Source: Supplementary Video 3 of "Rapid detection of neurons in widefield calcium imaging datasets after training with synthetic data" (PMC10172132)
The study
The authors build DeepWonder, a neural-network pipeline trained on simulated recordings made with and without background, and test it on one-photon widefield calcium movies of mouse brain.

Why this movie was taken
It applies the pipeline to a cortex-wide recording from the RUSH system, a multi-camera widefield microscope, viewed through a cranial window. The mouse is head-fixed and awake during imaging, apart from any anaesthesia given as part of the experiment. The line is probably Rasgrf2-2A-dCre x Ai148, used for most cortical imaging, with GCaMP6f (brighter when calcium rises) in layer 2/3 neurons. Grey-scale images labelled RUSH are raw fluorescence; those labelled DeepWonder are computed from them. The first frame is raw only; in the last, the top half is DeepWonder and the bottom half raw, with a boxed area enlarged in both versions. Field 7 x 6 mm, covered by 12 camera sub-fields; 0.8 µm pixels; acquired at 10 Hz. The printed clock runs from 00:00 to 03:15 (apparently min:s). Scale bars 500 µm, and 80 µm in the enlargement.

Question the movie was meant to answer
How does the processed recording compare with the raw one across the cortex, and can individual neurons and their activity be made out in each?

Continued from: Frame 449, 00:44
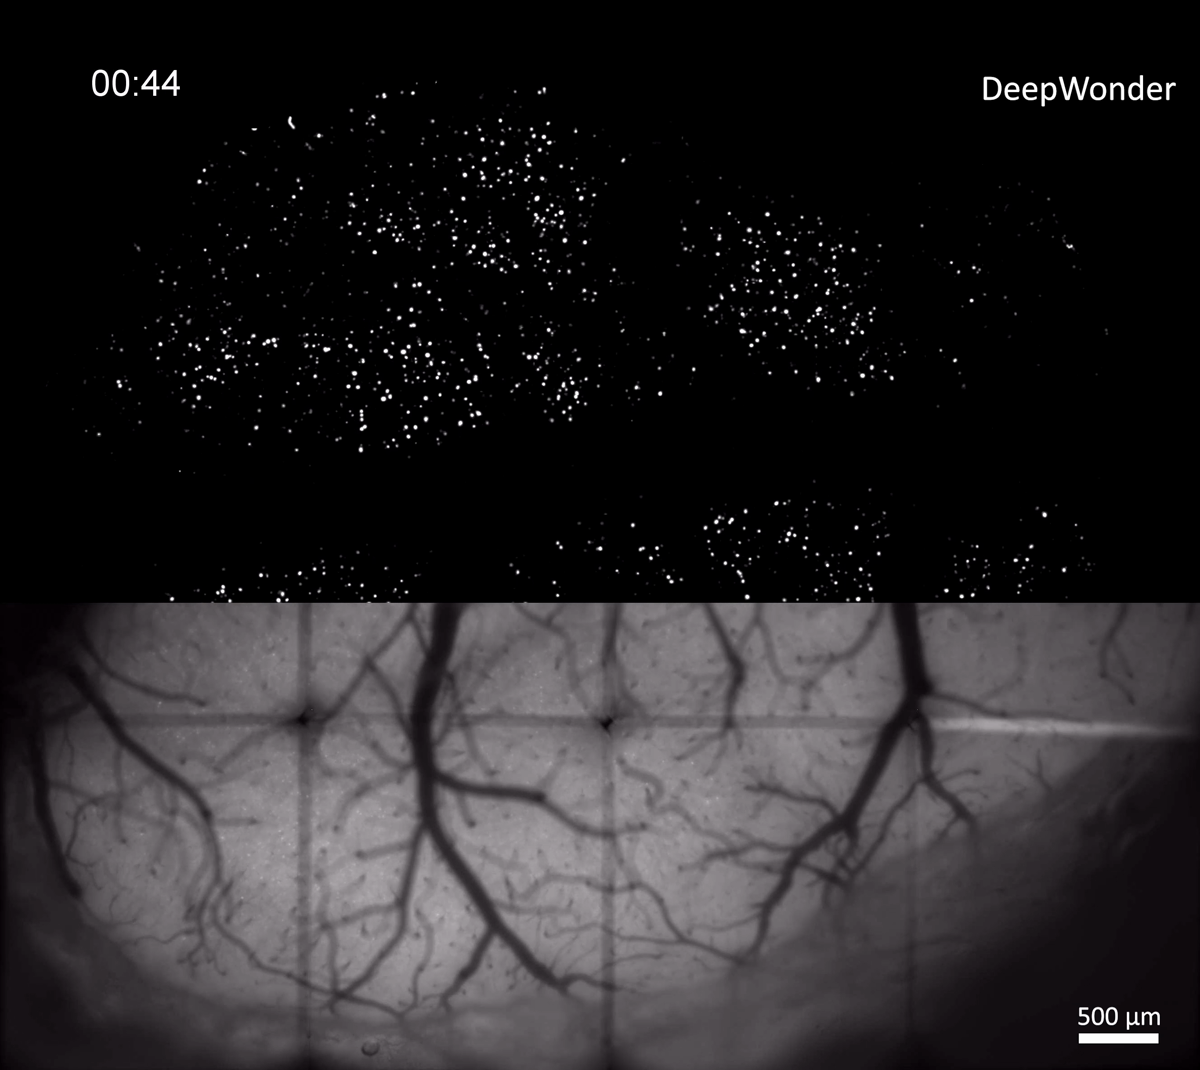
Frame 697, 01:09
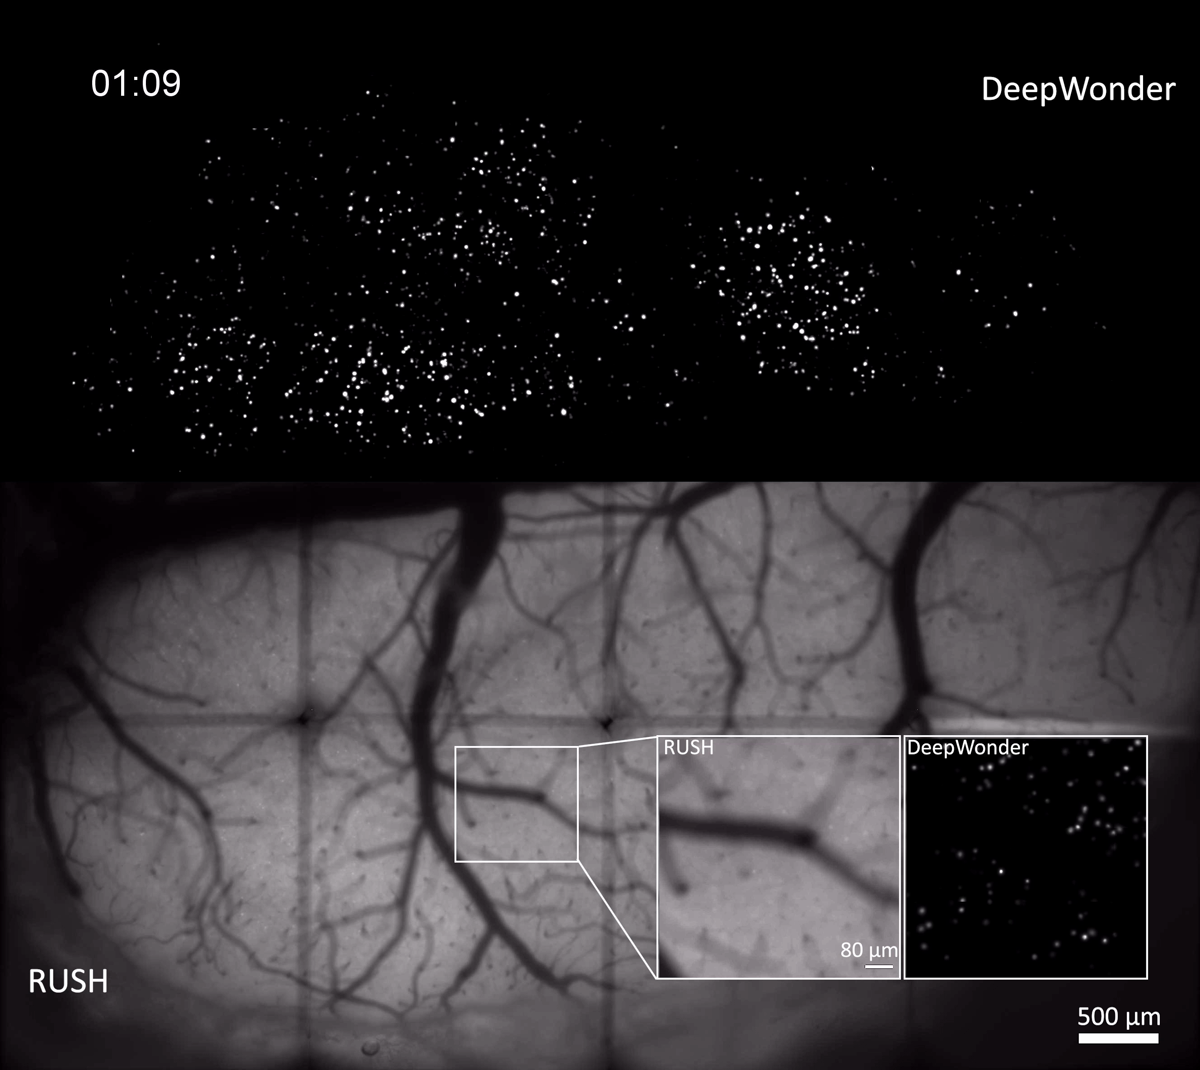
Layer 2/3 activity probably shifts between local populations and then quietens on both sides of the brain, while the map of cell fields stays put. In the less crowded hemisphere, the group beyond the thick vein is strong around 00:47 and again around 00:59, then drops by about a third by 01:02. The lateral field declines throughout and reaches its low point near 01:07, when the sinus-side field is also at its weakest; all three recover by 01:09. Over the same seconds the raw glow of the opposite hemisphere sinks by 2–3% and stays low to 01:09. Fewer neurons spiking on both sides, as in a passing change of state, would explain the shared lull, though more blood in the tissue would also darken the glow.

The enlargement, beside the large vein of the other hemisphere, now resolves spots of roughly soma size. Some keep their places while changing brightness: cells near the vein's fork are brightest around 00:57–01:01, then fade, and fewer cells remain bright by 01:09. At 00:57 and 01:01, faint raw specks there match bright processed somata, so the strongest transients survive the raw glow while most are buried. The lateral streak is gone, arguing against a fixed residue.

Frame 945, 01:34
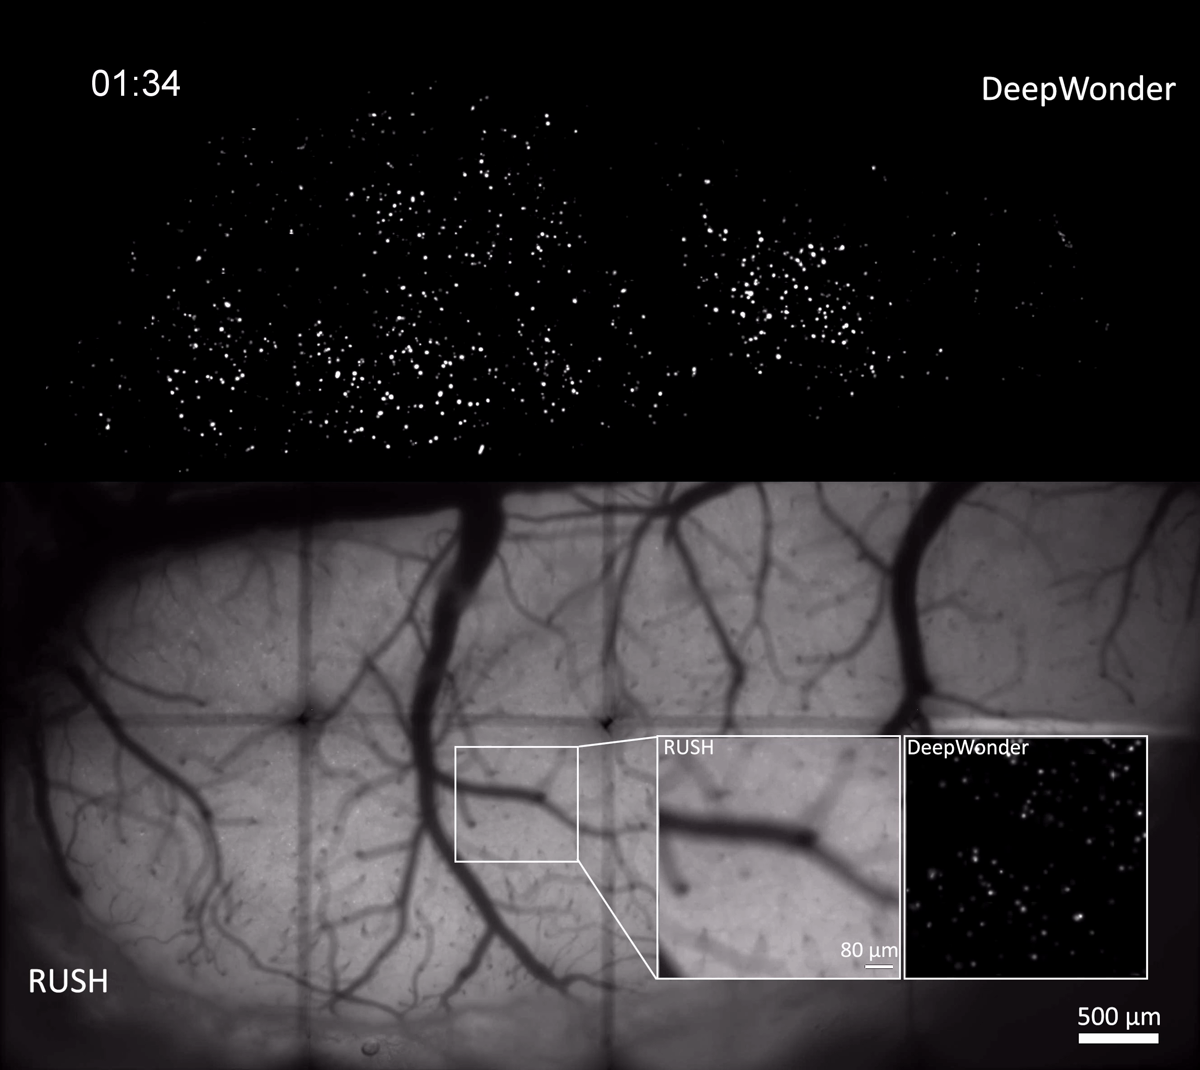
Layer 2/3 populations probably keep taking turns, with one strong local burst in the denser hemisphere early on. Around 01:14, the cells in that hemisphere's enlargement roughly double in number of bright spots within a few seconds, and the raw tissue around them brightens by about 5% in the same place while neighbouring areas hardly change. A rise this local and present in the raw light points to real firing of somata and neuropil there. The lateral field of the opposite hemisphere peaks about two seconds later.

In that less crowded hemisphere, the group beyond the thick vein is strong to about 01:15, thins by 01:18, surges near 01:28, then loses more than half its brightness by 01:32 and partly refills by 01:34. The field nearer the sinus holds through 01:25 and gains a little near 01:28, so these swings are not a shared loss of brightness. The cells at the far end nearly vanish around 01:18 and return only weakly. Spiking that shifts between local circuits would explain this, though computational fluctuation may add to it.

In the enlargement, somata below the vein remain active until about 01:25, then dim by 01:34. A short streak is again visible at the far end; its reappearance suggests an intermittently active neurite or slight vessel movement.

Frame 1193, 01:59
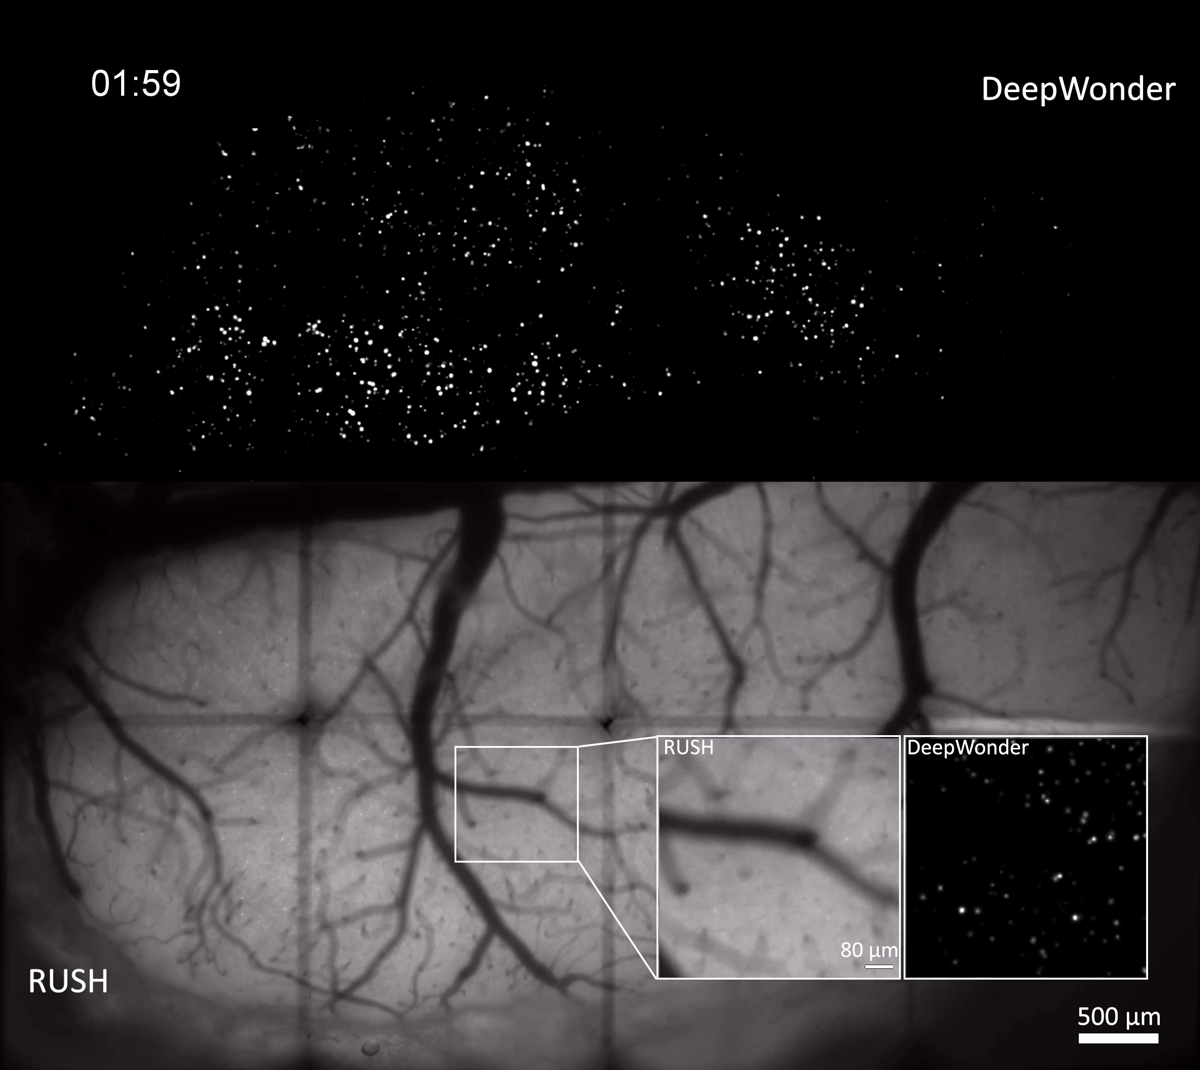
Layer 2/3 neurons on both sides probably fall quiet together and then fire together around 01:56, after a spell of activity near the sinus. In the less crowded hemisphere, the sinus-side field gains a dense, bright core by 01:42 and holds it until about 01:51, much longer than one brief GCaMP6f transient, so its cells probably fire repeatedly or in turn. The lateral field is strongest around 01:44, and cells in the gap toward the thick vein brighten near 01:50 and then fade.

By 01:54, the lateral field, the sinus-side field, the group beyond the thick vein and the opposite hemisphere's enlargement have all dimmed, and the raw glow of that hemisphere is slightly low. Then, within less than a second, the lateral field nearly doubles, the other fields and the enlargement rebound, and the raw glow rises by 3–5% over most of the opposite hemisphere. The sudden rise is too fast for a change in blood volume and too uneven across the tissue for a lamp flicker, so it probably reports widespread spiking with its neuropil. Largely bilateral fluctuations of this kind are known from awake mice (PMC6510533). By 01:59, the somata have mostly settled while the raw glow remains raised in places.

In the enlargement, two prominent somata at 01:59 appear to reoccupy positions bright earlier, one at 01:34 and one around 01:46, as expected if the same neurons fire again.

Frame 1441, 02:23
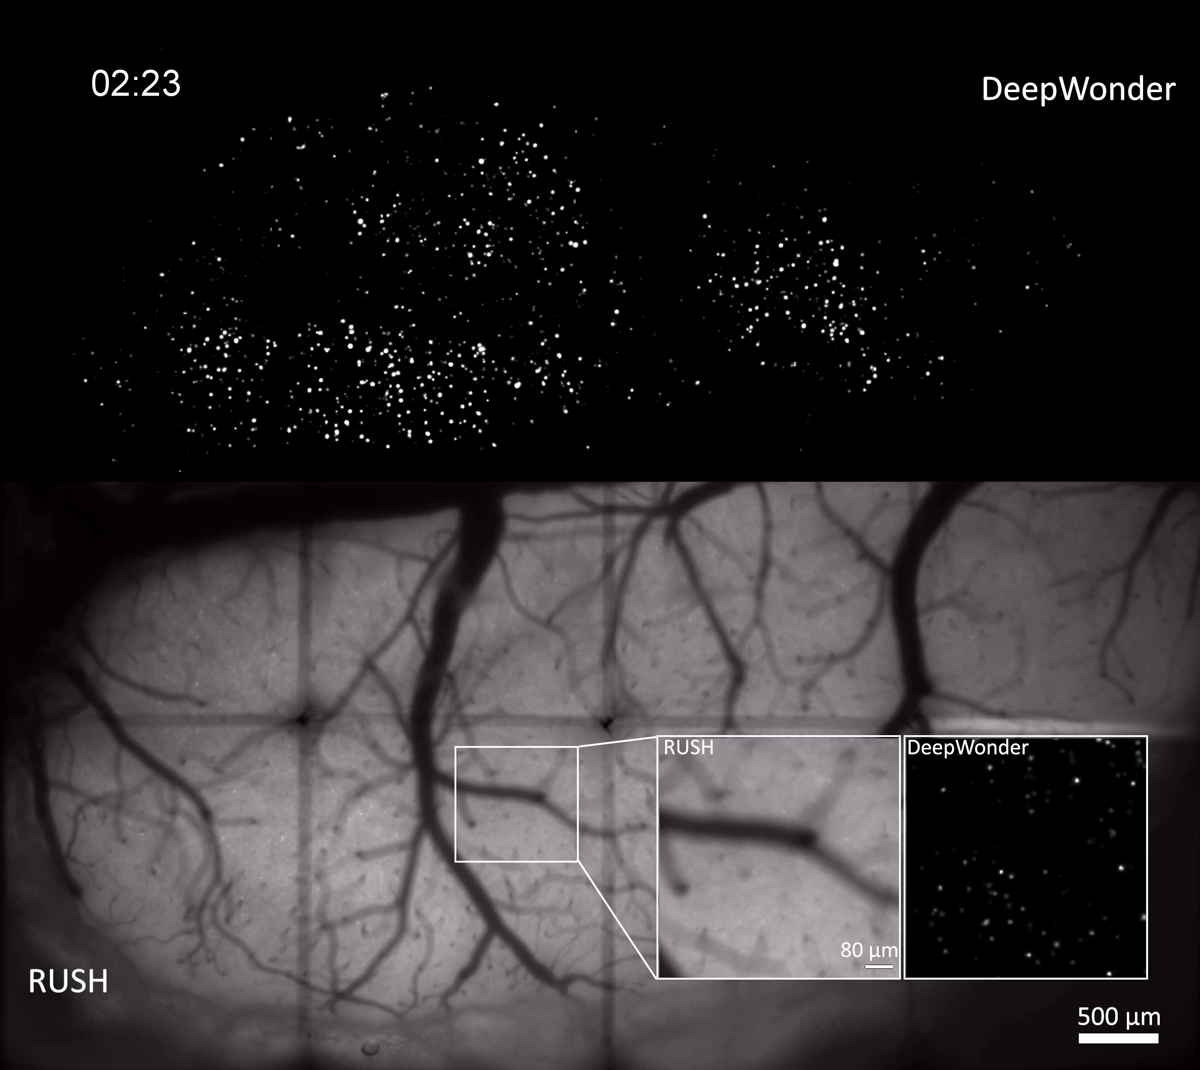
Layer 2/3 neurons probably regain strength field by field and then fire together in both hemispheres near 02:23. In the less crowded hemisphere, a few far-end cells appear around 02:04 and fade, the lateral field stays weak apart from its half toward the thick vein, and the sinus-side field keeps a bright core. In the opposite hemisphere's enlargement, somata beside the vein's branch surge around 02:11 and are dim by 02:20, so at first the two sides follow separate courses.

From about 02:22, that changes. The lateral field more than doubles within about a second, the group beyond the thick vein brightens by more than a third, and the enlargement doubles its number of bright somata. The raw glow of the enlarged hemisphere climbs by 3–6% at the same moment, in some areas more than others. The sinus-side field peaks nearly a second after the lateral field and is dense along most of its length at 02:23, while the lateral cells are already fading. Shared input that reaches the lateral areas first, or activity that spreads from them, could produce this order. The matching raw rise makes a purely computational surge unlikely.

The two enlarged somata prominent at 01:59 no longer stand out, as expected for transients.

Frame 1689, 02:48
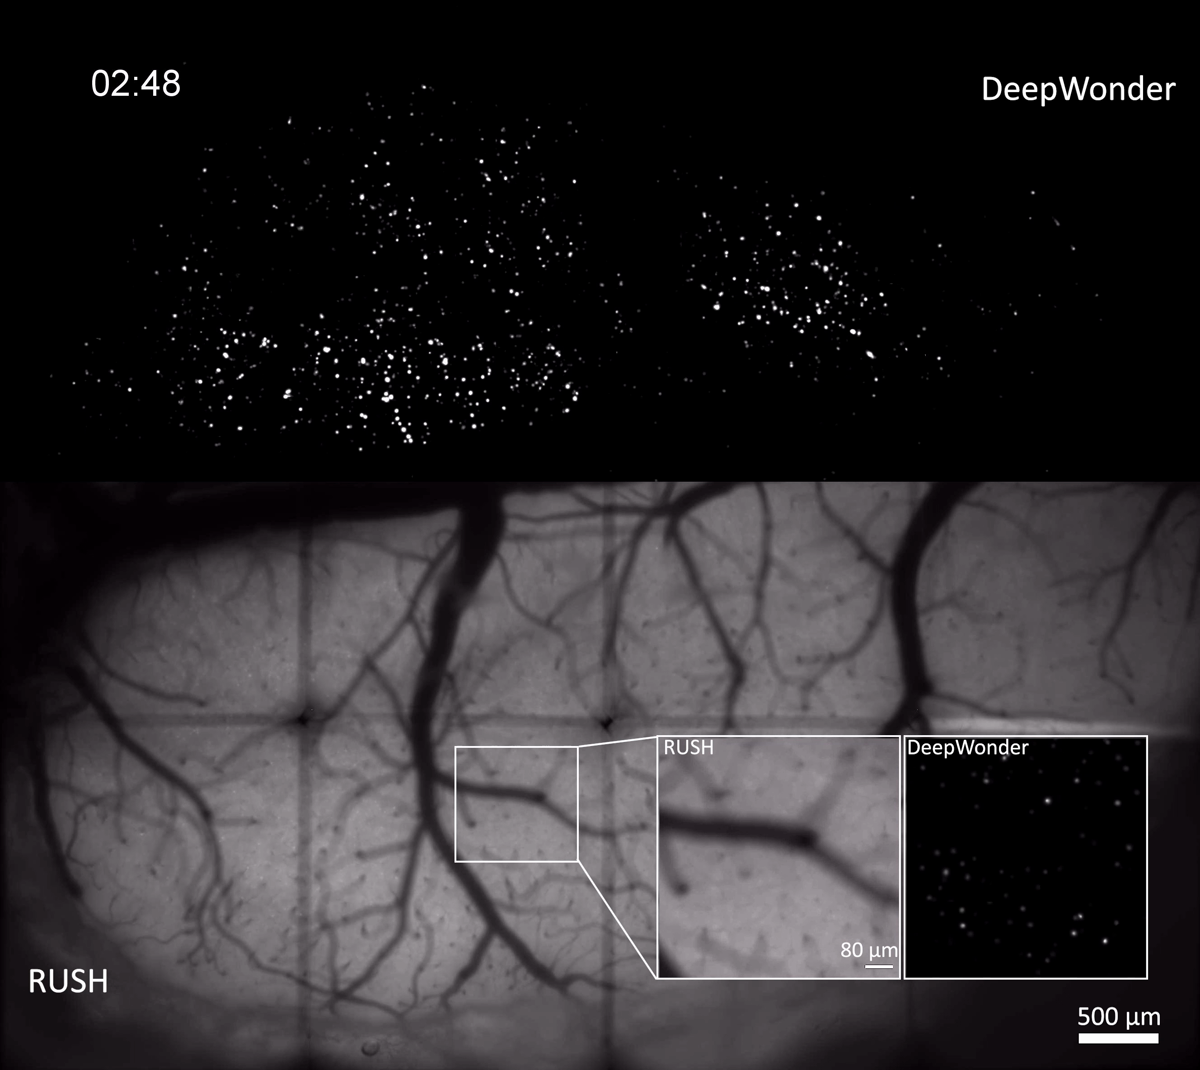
Layer 2/3 neurons beside the sinus in the less crowded hemisphere probably keep firing repeatedly while activity elsewhere ebbs on both sides. The surge at 02:23 fades within a few seconds, most visibly in the lateral field. The group beyond the thick vein refills between about 02:30 and 02:36, then weakens, and the sinus-side field holds its dense core to about 02:46. Around 02:39–02:41, a few somata in the cell-poor gap between these populations brighten, then largely fade by 02:44, as expected for brief local recruitment followed by calcium clearance. By 02:48, even the sinus-side field has lost about a fifth of its brightness.

In the opposite hemisphere's enlargement, somata below the vein strengthen near 02:32, but few cells stay bright after about 02:40. The raw glow of that hemisphere sinks at the same time, by about 6% between 02:30 and 02:48. Falling neuropil calcium during a quiet state would darken it, and so would wider vessels absorbing more light. Beside the vein's branch, an elongated bright spot near 02:36 breaks into two or three beads by 02:40 and then disappears, which makes adjacent active cells likelier than a vessel residue.

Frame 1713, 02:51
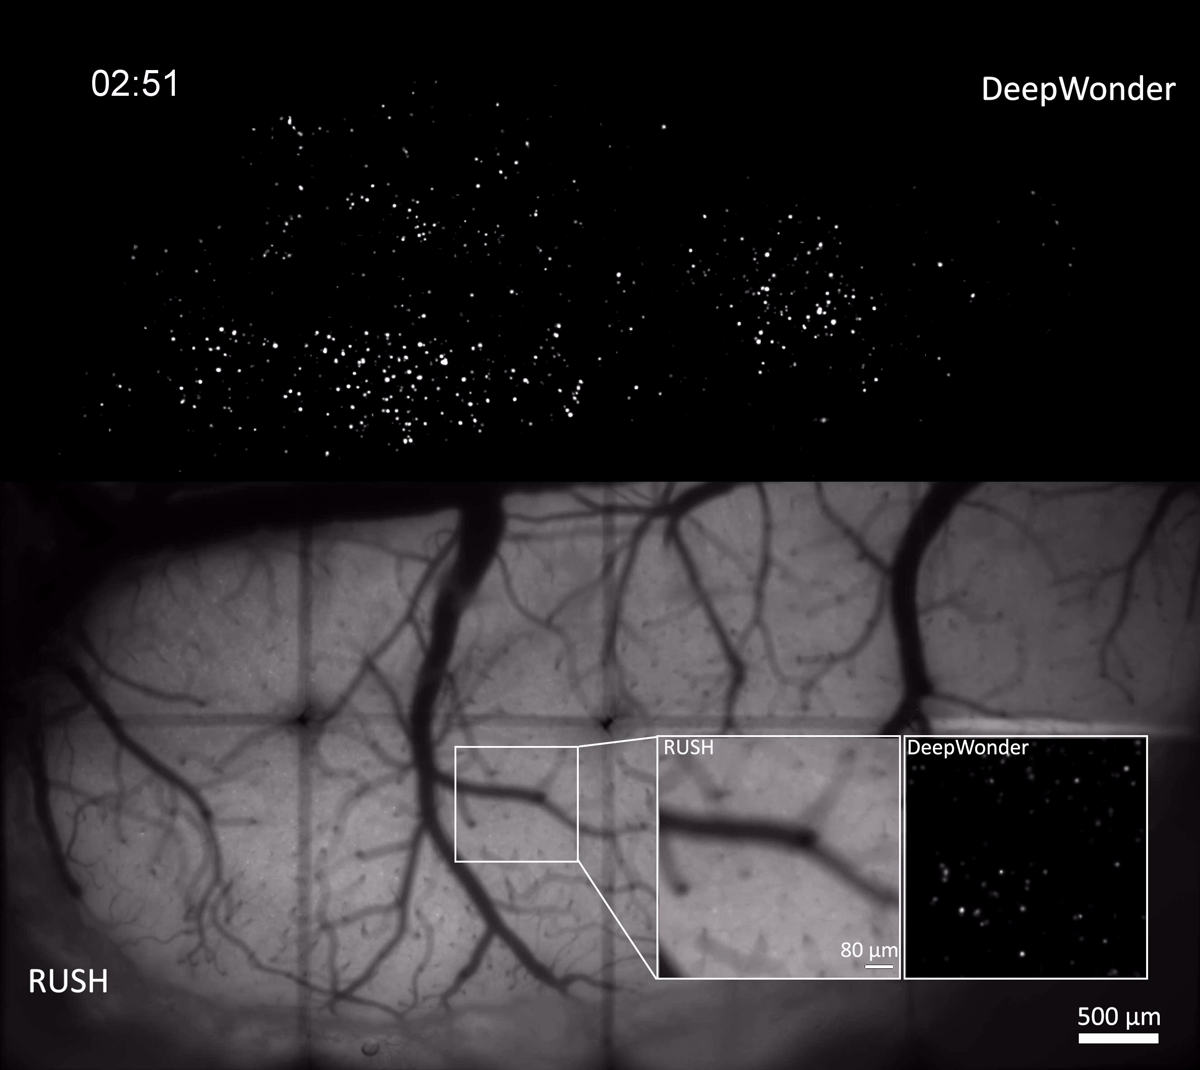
Layer 2/3 neurons below the vein in the enlargement probably fire together around 02:49, while most populations on the other side keep getting quieter. Several enlarged somata and one cell farther from the vein brighten within about half a second, are strongest near 02:50, then begin to fade by 02:51. This quick rise and slower decline fits spike-driven calcium entry followed by clearance. A pair of cells that led just beforehand dims, so the local group changes members. The raw glow in the enlargement rises by about 3% as these cells brighten, while the larger raw fields stay at their low level, in keeping with a local burst.

In the opposite hemisphere, the lateral field thins steadily to its weakest so far, leaving a small bright cluster at its outer margin, and the group beyond the thick vein also loses bright cells. The sinus-side core holds to 02:50 and then loses about a sixth of its bright somata by 02:51. Reduced shared drive would quieten these fields together while leaving a local circuit free to fire, though computational fluctuation remains possible.

